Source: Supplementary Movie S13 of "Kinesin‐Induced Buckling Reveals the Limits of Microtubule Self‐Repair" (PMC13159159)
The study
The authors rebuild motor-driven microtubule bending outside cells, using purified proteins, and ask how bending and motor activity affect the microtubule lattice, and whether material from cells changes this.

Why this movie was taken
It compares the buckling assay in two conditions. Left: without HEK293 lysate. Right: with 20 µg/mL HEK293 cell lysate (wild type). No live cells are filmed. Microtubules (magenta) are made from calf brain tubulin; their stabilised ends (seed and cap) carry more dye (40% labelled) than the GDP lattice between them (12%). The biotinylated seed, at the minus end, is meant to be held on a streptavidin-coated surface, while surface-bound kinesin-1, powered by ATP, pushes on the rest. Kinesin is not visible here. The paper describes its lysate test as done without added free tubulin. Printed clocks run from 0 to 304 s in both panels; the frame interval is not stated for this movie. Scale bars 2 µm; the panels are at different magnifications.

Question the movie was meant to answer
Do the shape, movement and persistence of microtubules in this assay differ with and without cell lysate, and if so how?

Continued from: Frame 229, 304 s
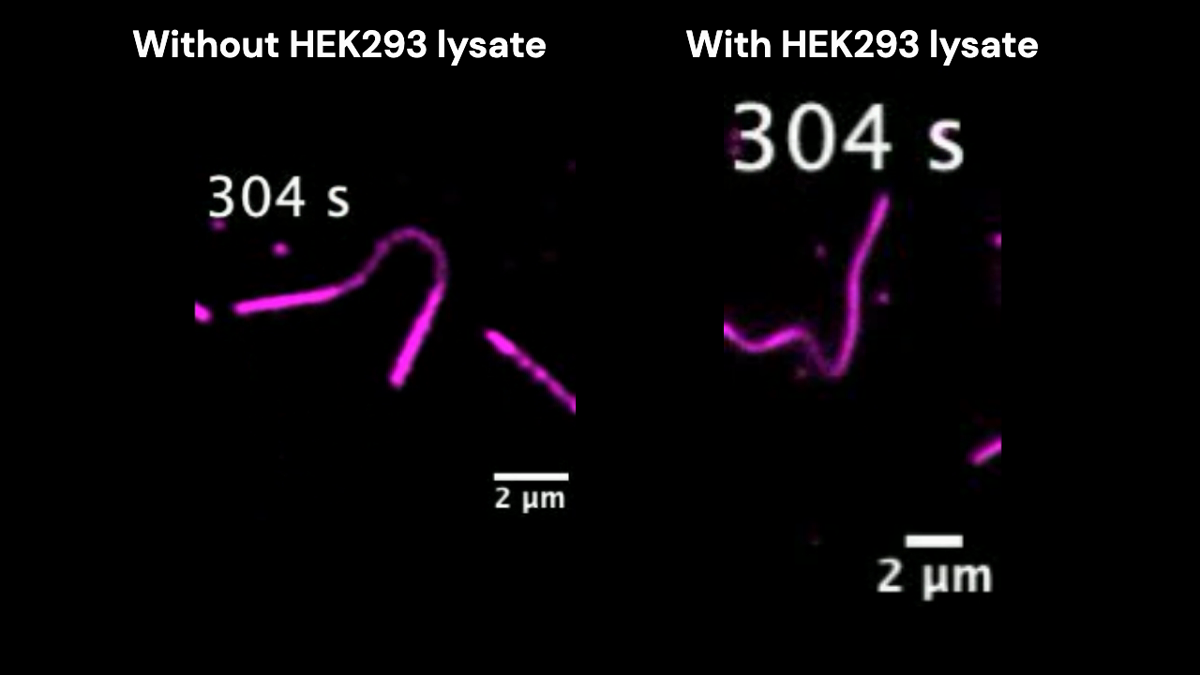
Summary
Surface-bound kinesin-1 pushes microtubules minus-end first. If the seed or another stretch is held, the filament buckles; otherwise it glides. Both buckled lattices were already bent at 0 s and still pushed into new bends at 304 s.

Without lysate, the cap advanced lattice-first, bends travelled toward the anchor, and the seed pivoted around its tip. Early U and S shapes recurred about 32 s apart. The GDP lattice closed into a tight loop at 136 s and opened by 138 s; the seed hooked sharply at 264 s and relaxed by 270 s. Length stayed near 10 µm whenever measurable.

With lysate, the outer lattice looped, opened and was drawn back, its lower loop returning every 16–18 s early on. Hazy or dim stretches (58–64, 86–88, 102–106, 144–150, 212–228, 262–264 and 284–296 s, among others) all closed again, and several ended in a sudden outward release (90, 152, 266, 298 s). Some lasted while the filament hardly moved, so lift-off explains them better than motion blur. The visible stretch measured about 13 µm whenever continuous. Unheld microtubules mostly glided at 0.5–0.85 µm/s in both panels, showing active motors and ATP.

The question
The movie answers this partly. Persistence did not differ: both lattices survived 304 s without losing visible length, at bend radii down to 0.6–0.7 µm, near the average at which pinned taxol-stabilised microtubules broke in another kinesin assay [PMC9719553]. The filament with lysate looped and touched itself more often (0, 16, 260 s), cycled faster early on, and left the focal plane in about a quarter of images; without lysate, lattice faded only when the whole field blurred. However, there is one buckled filament per condition, the lysate one is longer and extends out of view, and anchoring or motor density could explain these differences. Clocks also limit the comparison: Supplementary Movie S2 shows the same lysate-free filament with 1.5 s per step instead of 2 s, which would shorten its period to 24 s and raise its speeds by a third. No lysate effect is established. Lattice damage, tubulin exchange and repair cannot be seen here, so equal survival does not rule out a protective or damaging effect.

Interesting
1. The stabilised seed acts as a flexible hinge, bending about 130° at 264 s and recovering by 270 s. Its attachment probably holds only near the tip, passing load into stabilised lattice. I am confident of the bending, less of the cause. Varying streptavidin density and mapping the attachment would test it.

2. With lysate, the held part keeps a bend in the same place at 0, 102, 248 and 304 s, even when the lattice beyond is nearly straight (152 and 266 s). Multiple attachments or inactive motors could hold it, or the lattice could be permanently deformed. The persistence is clear, the cause unknown. Releasing the filament would show whether it straightens; labelled tubulin could reveal repair there.

3. Free ends sometimes outrun gliding, reaching about 2 µm/s or more (without lysate at 92 and 258 s; with lysate at 90, 152, 266 and 298 s). In the finer-sampled Movie S2, the 92 s swing carries the cap almost 3 µm within 0.6 s. Collective motor release of stored bending energy is likely, as reported for other pinned microtubules that detach, straighten and buckle again [PMC9719553], but motors are not visible here. Faster imaging with labelled kinesin, at varied motor densities, would test it.

